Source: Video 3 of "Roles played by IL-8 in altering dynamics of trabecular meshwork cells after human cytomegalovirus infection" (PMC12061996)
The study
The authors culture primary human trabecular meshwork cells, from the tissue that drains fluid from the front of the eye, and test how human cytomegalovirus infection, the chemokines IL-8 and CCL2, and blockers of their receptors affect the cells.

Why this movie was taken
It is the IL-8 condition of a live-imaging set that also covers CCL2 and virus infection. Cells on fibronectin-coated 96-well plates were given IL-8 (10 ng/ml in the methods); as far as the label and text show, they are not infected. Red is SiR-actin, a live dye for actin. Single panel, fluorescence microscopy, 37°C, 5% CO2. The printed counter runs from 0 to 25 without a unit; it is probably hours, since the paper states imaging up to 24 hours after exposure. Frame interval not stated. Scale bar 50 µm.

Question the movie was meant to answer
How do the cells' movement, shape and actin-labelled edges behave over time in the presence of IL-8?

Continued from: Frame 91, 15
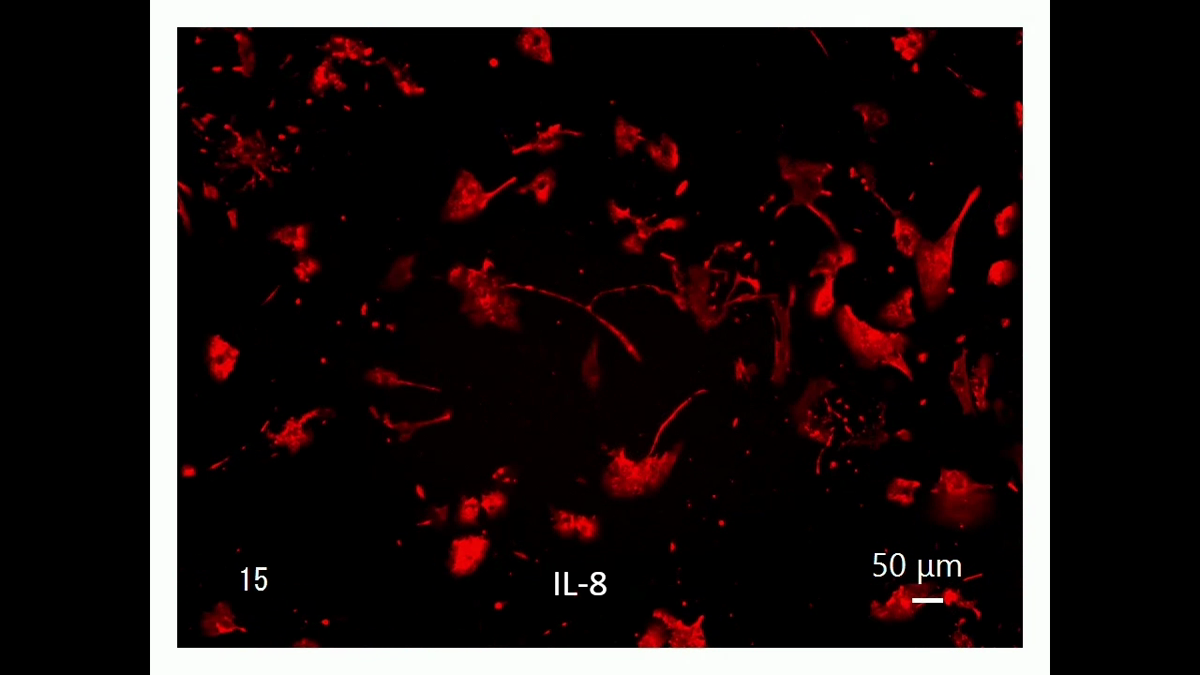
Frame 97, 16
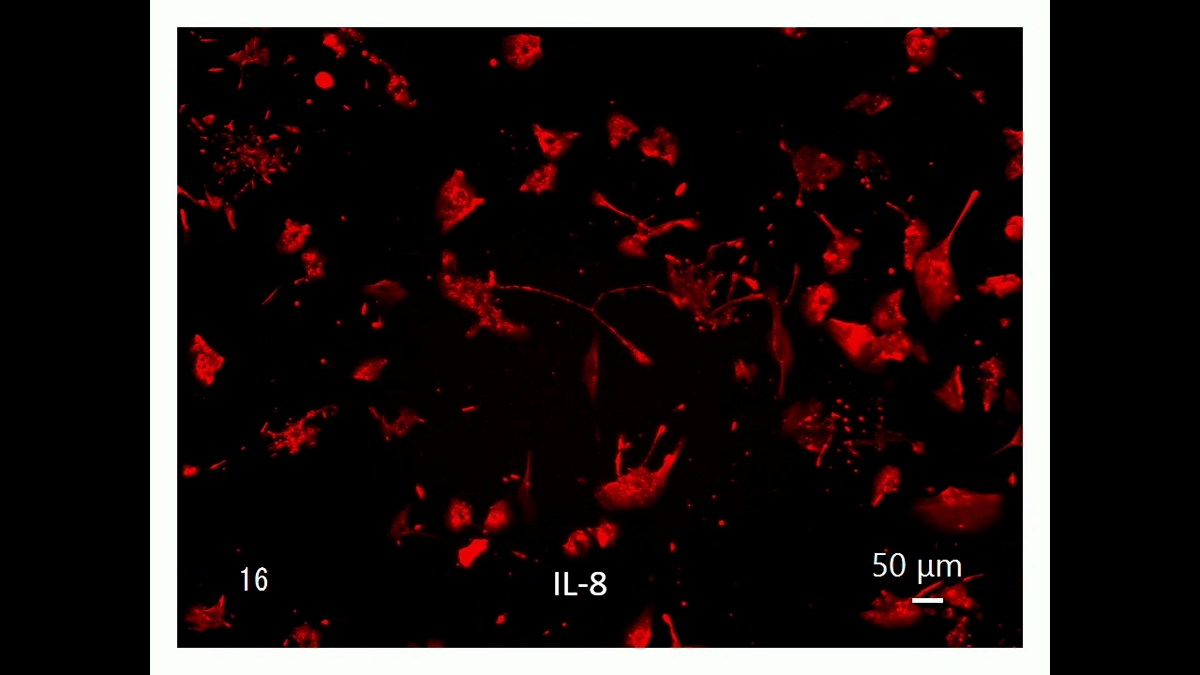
Withdrawal now dominates: many cells lose long processes in the same step, probably because actomyosin tension overcomes their end adhesions. The spindle below centre loses most of its bowed strand, leaving three shorter processes along its rear edge and an actin-rich speck on the strand's old path. Its body keeps moving the same way, by almost 20 µm, so losing the strand did not stop it. The triangular cell left of upper centre loses its process to its neighbour, which keeps a short spike. Both daughters left of centre also withdraw theirs, one leaving a fragment.

The shared timing permits a common trigger, but the central arms hold, and one narrow cell near the central cluster stretches into a spindle. Many bodies look more speckled; actin could be regrouping into puncta, though sharper focus would look similar.

A broad, faint cell at lower right spreads further. Below centre, the two touching bodies part, completing a probable division, and the pair to their left moves apart. Near the upper left, a smooth ball appears; mitosis or detachment could explain it.

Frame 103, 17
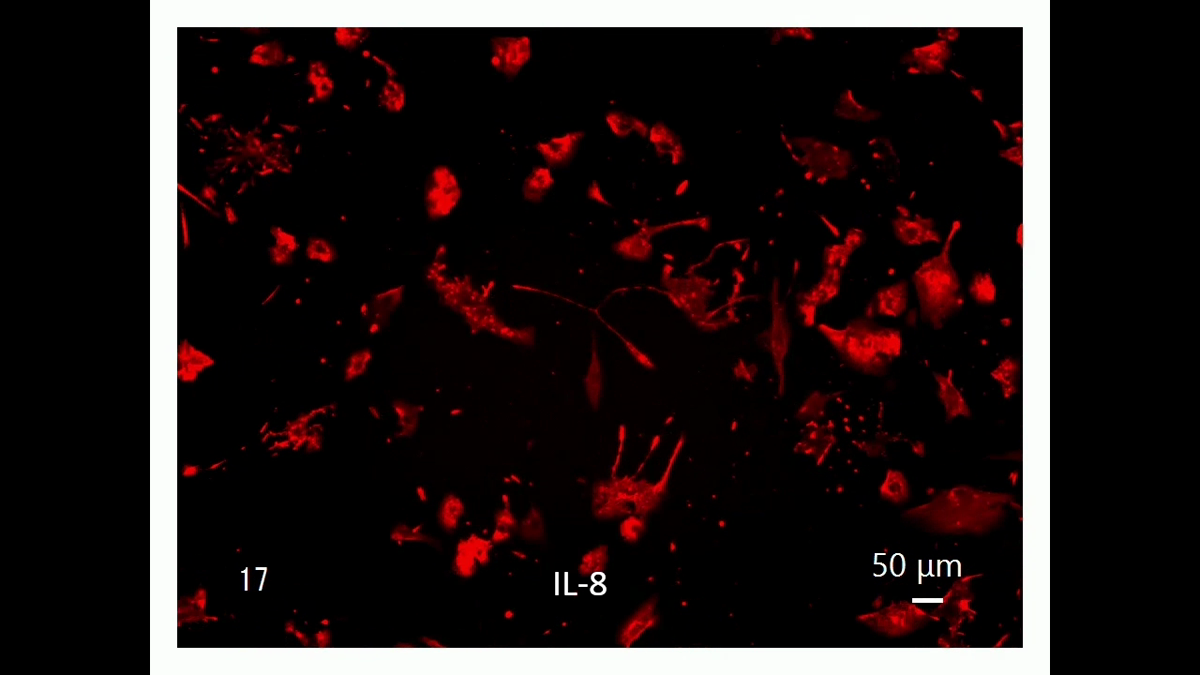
The central cell has finally broken free of its long arms. The strand parts beside the cell body, leaving a gap, while the branched remainder keeps its course and still runs to the ragged neighbour on the right. Its modest pull-back suggests low tension or adhesions along its length. The freed body extends a smooth, broad foot on its lower right side, probably renewed protrusion, so breaking a tether may let it repolarise.

Release continues elsewhere: the cell above the right-hand neighbour loses one arm, leaves an actin-rich fragment at the old anchor, and keeps the other. Below centre, the large cell moves about 25 µm further while its three rear arms stay anchored; they lengthen as the body leaves, and the middle one thins to a beaded thread, so they are probably tethers rather than new outgrowths. The broad lower-right cell spreads further.

The new pair beneath the large cell separates, one member reaching its edge, strengthening the case for division. The smooth ball at upper left has become lobed and ragged, but two daughters are not clear. Another cell left of upper centre rounds into a bright, lobed body. Responses remain cell-specific rather than a uniform IL-8 effect.

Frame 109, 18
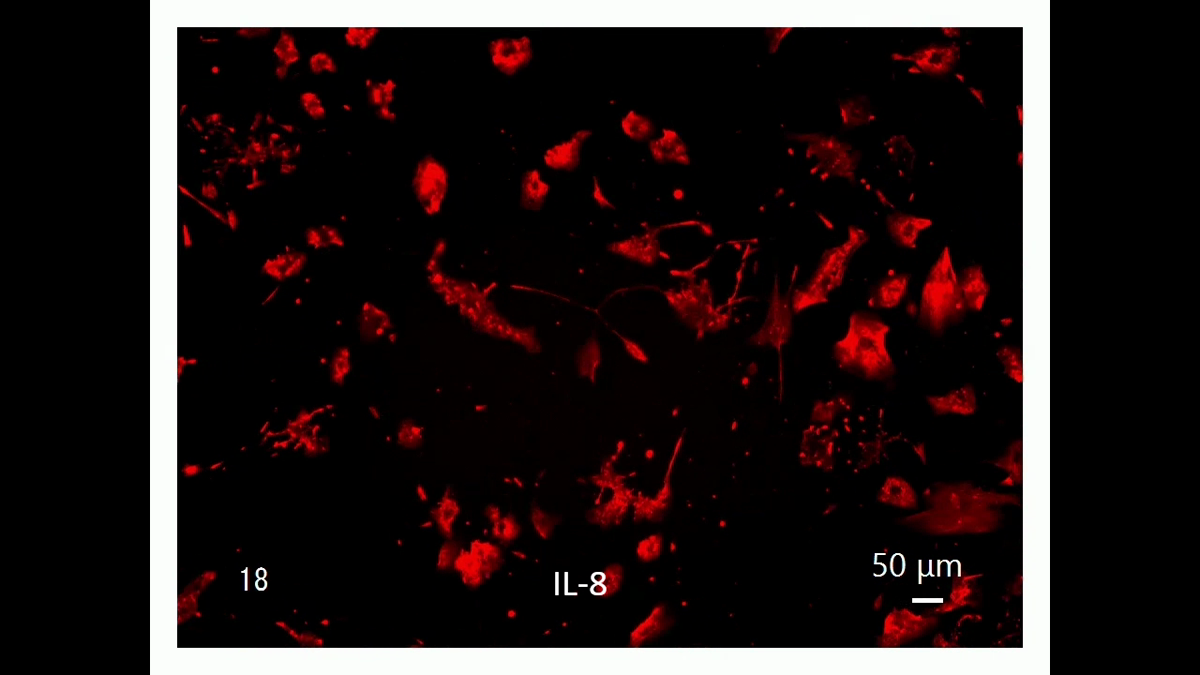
Retraction is now breaking up some cells' broad edges while others simply reshape. The large cell below centre loses its middle arm, leaving an actin-rich bead, and its left arm collapses to beads; only the right arm holds. Its body splits into ragged, branched actin strands, as expected if a shrinking edge leaves fibres behind. The starburst-like cell at upper left also loses its faint central actin, leaving rods and dots; retraction or death could explain this.

The freed central cell stops its leftward drift. Its upper end stays anchored while its smooth foot narrows but reaches about 15 µm further, so the cell is being stretched between two holds rather than travelling. The spindle below its abandoned, still-anchored strand withdraws its lower tail and compacts upward.

On the right, the long beaded cell regathers into a continuous spindle. At upper left, the lobed cell is replaced by two separate bodies, favouring division; the bright body left of upper centre remains single.

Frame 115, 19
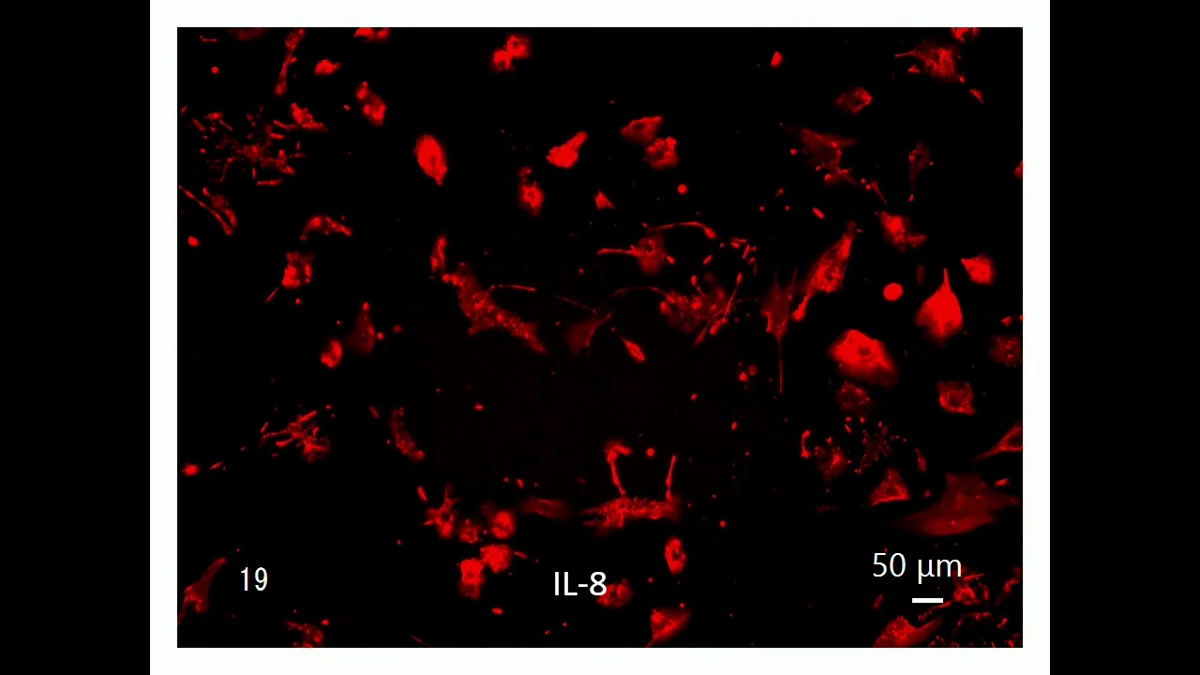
The large cell below centre has pulled its ragged strands back into one continuous, actin-rich band, so the breakup at clock 18 was reversible. Two upright arms join this body. The left one stands where beads lay and ends in a swollen, actin-rich tip; residual membrane may have linked those beads, letting actin reassemble along the old path. The right arm shortens.

The central cell has nearly parted from its anchored upper end, leaving a small actin-rich piece behind a thinned neck, as its body now shifts toward its lower-right foot. The branched strand it abandoned breaks up, and the far tip of its lower arm is left as an isolated compact body. To its right, the ragged cell's branched arm also breaks into beads. The cell above instead gains a thin left process as its body shifts toward its remaining arm, suggesting a trailing tether with slight outgrowth.

The lobed cell in the lower-left cluster becomes two bodies, probably by division. At the top, a ring-like cell becomes two-lobed, possibly in cytokinesis. On the right, one small cell rounds into a ball, where mitosis, detachment or death remain open. The bright body left of upper centre moves upward undivided, weakening the case for mitosis.

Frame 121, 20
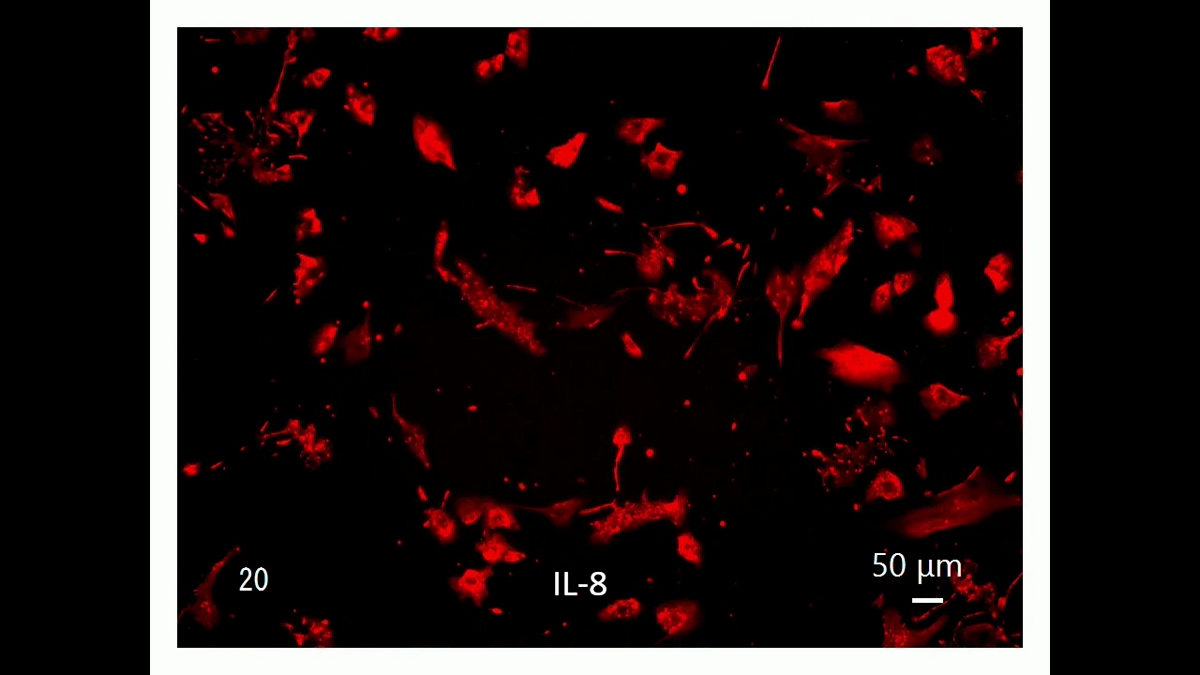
Division and re-spreading continue at the right, where the small ball left open at clock 19 has become two separate, textured bodies, favouring mitotic rounding over detachment or death. The bright tapered cell beside them becomes two-lobed with a narrow waist; cytokinesis is possible, but so is contraction around its old process. The top two-lobed cell has separated into one elongated body and two small ones, so a simple two-daughter division is not clear.

Cells are also trading broad edges for a single axis. The broad, faint cell at lower right narrows into a streaked band, probably as actomyosin tension aligns its actin along the holding ends. The forked cell right of centre loses its upper spikes but keeps its lower tail, and a ragged cell left of the central gap regathers into a spindle. The large cell below centre loses its right arm, while the swollen tip of its left arm becomes a distinct, bright body about 30 µm across that draws away on a thin stalk. This may be a fragment of the parent pulling free, although a small separate cell attached there would look the same. The bright body left of upper centre becomes spindle-shaped and stays undivided.

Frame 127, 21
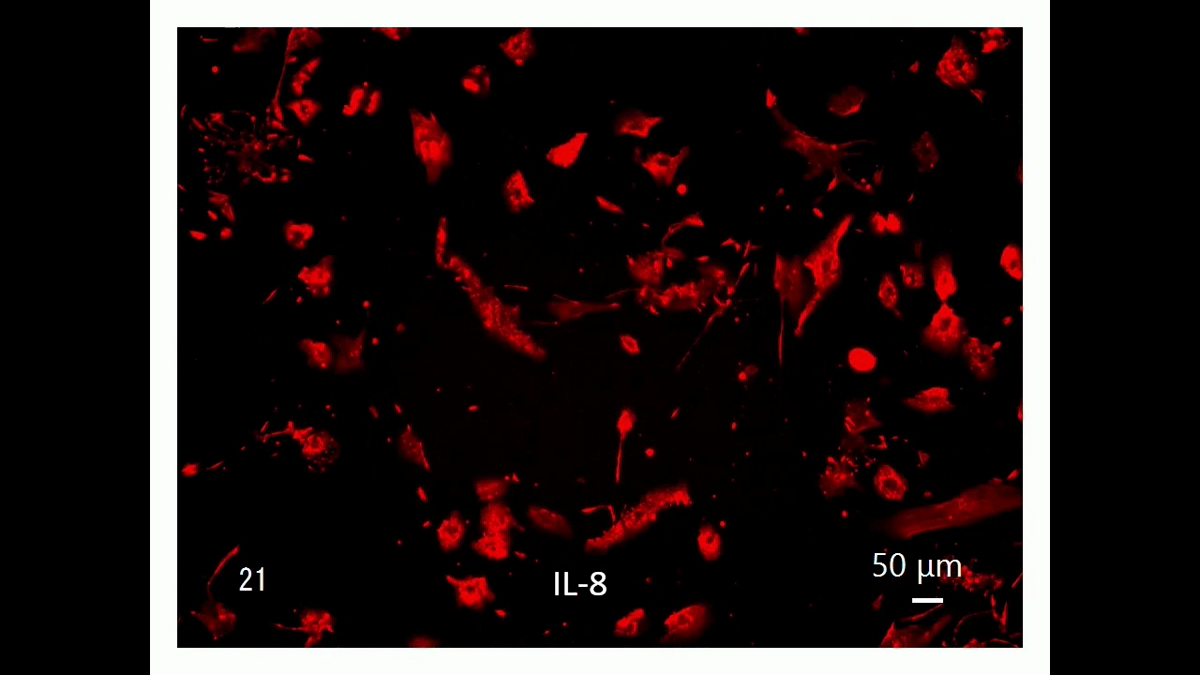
At least one division is now well advanced. The two-lobed cell at the right has become two textured bodies joined by a thin neck, favouring late cytokinesis over simple contraction. The thick, bright cell below it, star-shaped at clock 18, shrinks into a small, smooth ball; this is probably mitotic rounding, in which adhesions are dismantled and the actin cortex stiffens, but detachment or death remains possible. At the top, the three pieces of clock 20 have settled into two bodies, which fits two daughters after all. Two other cells, one at upper left and one above the joined pair, become bright and two-lobed, so cytokinesis is possible in both. One cell is failing: the upper daughter of the clock 11 ball has become uniformly bright, without its dark nuclear area, and has kept the same tapered outline since clock 19 while its neighbours move, as a dead or rigidly contracted cell would.

The beaded patch condenses along one edge into a compact, granular body, so part of it may be a living cell. The broad lower-right cell narrows further into a straight, streaked band, consistent with actin bundles aligning under tension. Below centre, the large cell tightens into a serrated band, and the stalk of its bright fragment parts from it.

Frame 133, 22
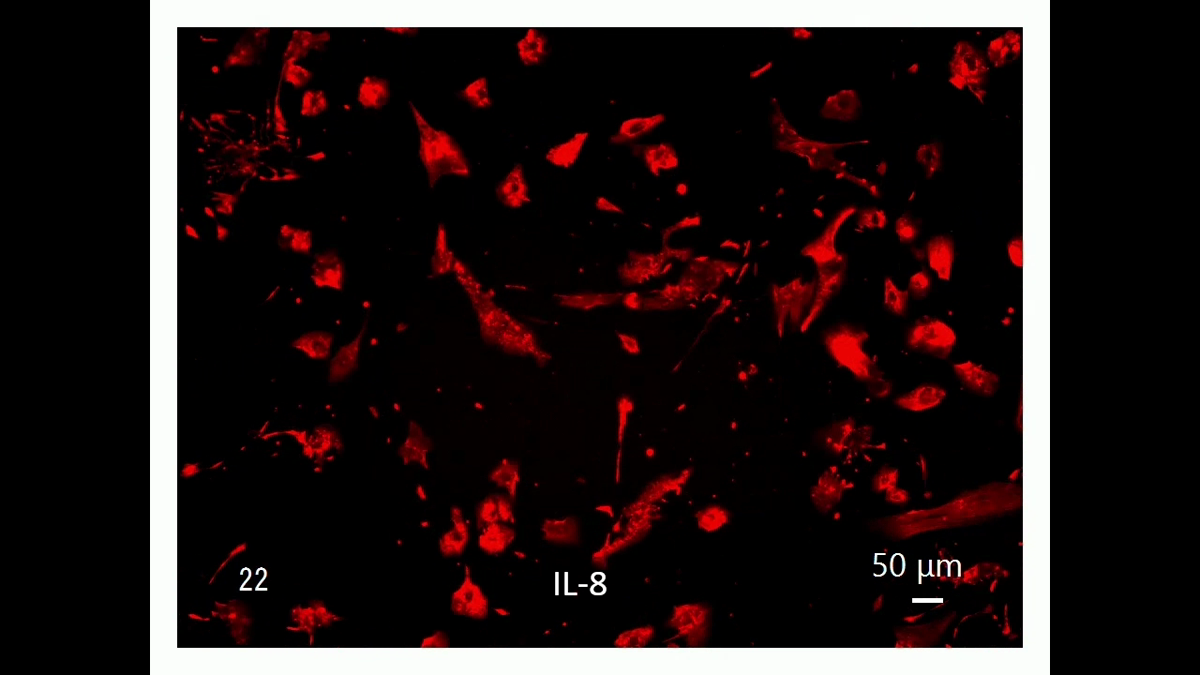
Several rounded cells are resolving their fates, and not all by dividing. The joined pair at the right has lost its thin neck and become two well-separated bodies, which strongly supports completed cytokinesis. The two-lobed cell above it is likewise replaced by two bodies. A ring-like cell toward the lower right becomes two small, touching bodies, possibly another division. The upper-left two-lobed cell, however, now appears as one ragged body, so contraction or blebbing fits better than the cytokinesis suggested at clock 21. The smooth ball elongates with a diffuse edge but no clear daughters; re-spreading and early division both remain possible.

Other cells rebalance grip and tension. The forked cell right of centre pulls in most of its long tail, probably by releasing its end adhesion. The large cell below centre draws its serrated band into a pointed spindle. The faint spindle that had been moving up from below the abandoned strand now meets the ragged cell beside the central cell, and that cell's own edge fills in and partly smooths, favouring renewed spreading. Neighbours still differ, so no uniform IL-8 response is evident.

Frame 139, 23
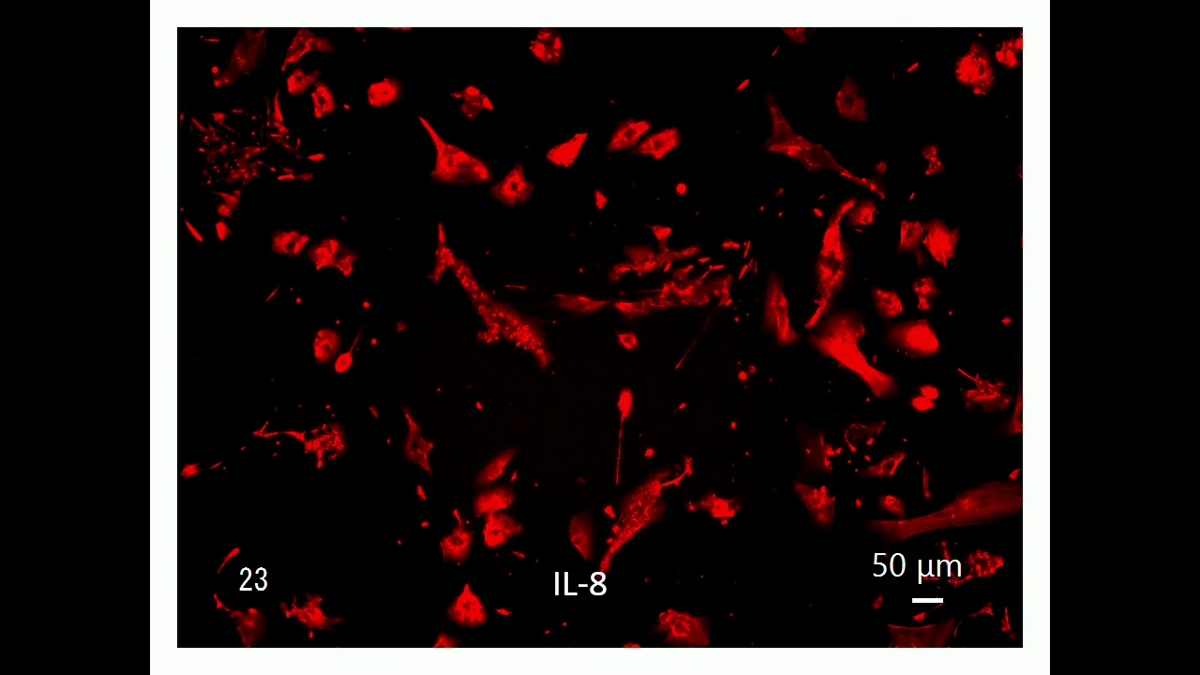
Division continues among the cells at the right, where a flattened oval cell has become two small, bright, touching lobes. Rapid rounding and cytokinesis within this step would explain it, though blebbing remains possible. The touching pair below has separated, strengthening clock 22's suggestion of division. On the left, a faint spindle draws its body into a bright teardrop on its long process, possibly entering mitosis.

Other cells are resetting their grip. The granular body at the edge of the beaded patch is now smooth and triangular, leaving a few stationary dots behind, so at least one living cell was part of that patch or crept across it. Right of centre, the forked cell straightens into a spindle while its lower-left part becomes a separate narrow body, so the fork was probably two overlapping neighbours. The bright, diffuse-edged cell beneath stretches and broadens at both ends. The triangular cell left of upper centre keeps its upper tip but swings its body rightward as its lower corner withdraws, consistent with tension pivoting it around the adhesion that holds.

The ragged cell beside the central cell breaks up again into rods and dots, and the central cell's edges become beaded, probably through retraction or blebbing.

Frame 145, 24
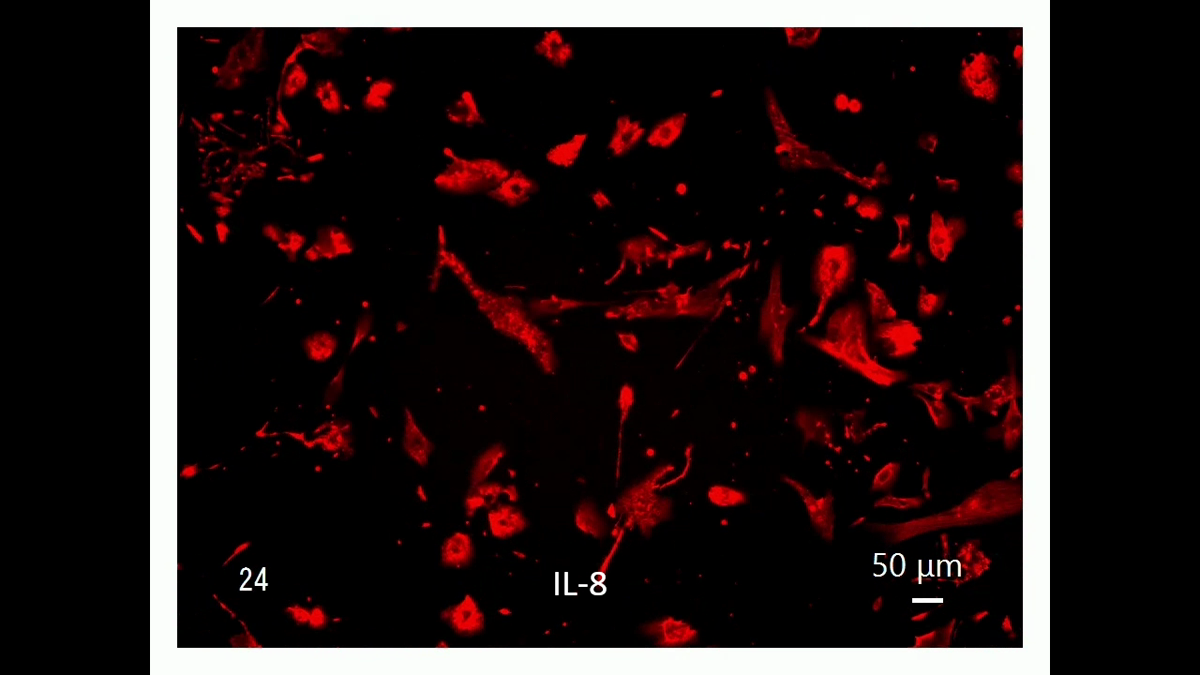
Actin edges that broke up by clock 23 are becoming continuous again, so that damage was reversible. The central cell loses most of its edge beading and fills out, favouring transient blebbing or retraction over death, and the ragged cell beside it regathers into a band tapering along its former spikes.

Two divisions are likely in this step. On the left, the bright teardrop has become two faint spindles joined tip to tip by a thread, as daughters are when they crawl apart before abscission. At upper right, a flattened cell becomes two small, bright balls. The two touching lobes at the right give way to angular, flattened material, which fits re-spreading, though two daughters cannot be traced.

Tension and grip are redistributed elsewhere. The triangular cell loses the upper tip it had pivoted around and draws up against its neighbour, probably because that adhesion failed. Right of centre, the spindle pulls in its upper end but keeps its lower tail, while the bright cell beneath spreads into a fan bordered by a strong actin bundle, as expected when a contractile cable spans anchored corners; an overlapping neighbour is possible. The cell from the beaded patch elongates into a spindle. The large cell below centre collapses into a ragged body with two arms, so its spindle form was temporary.

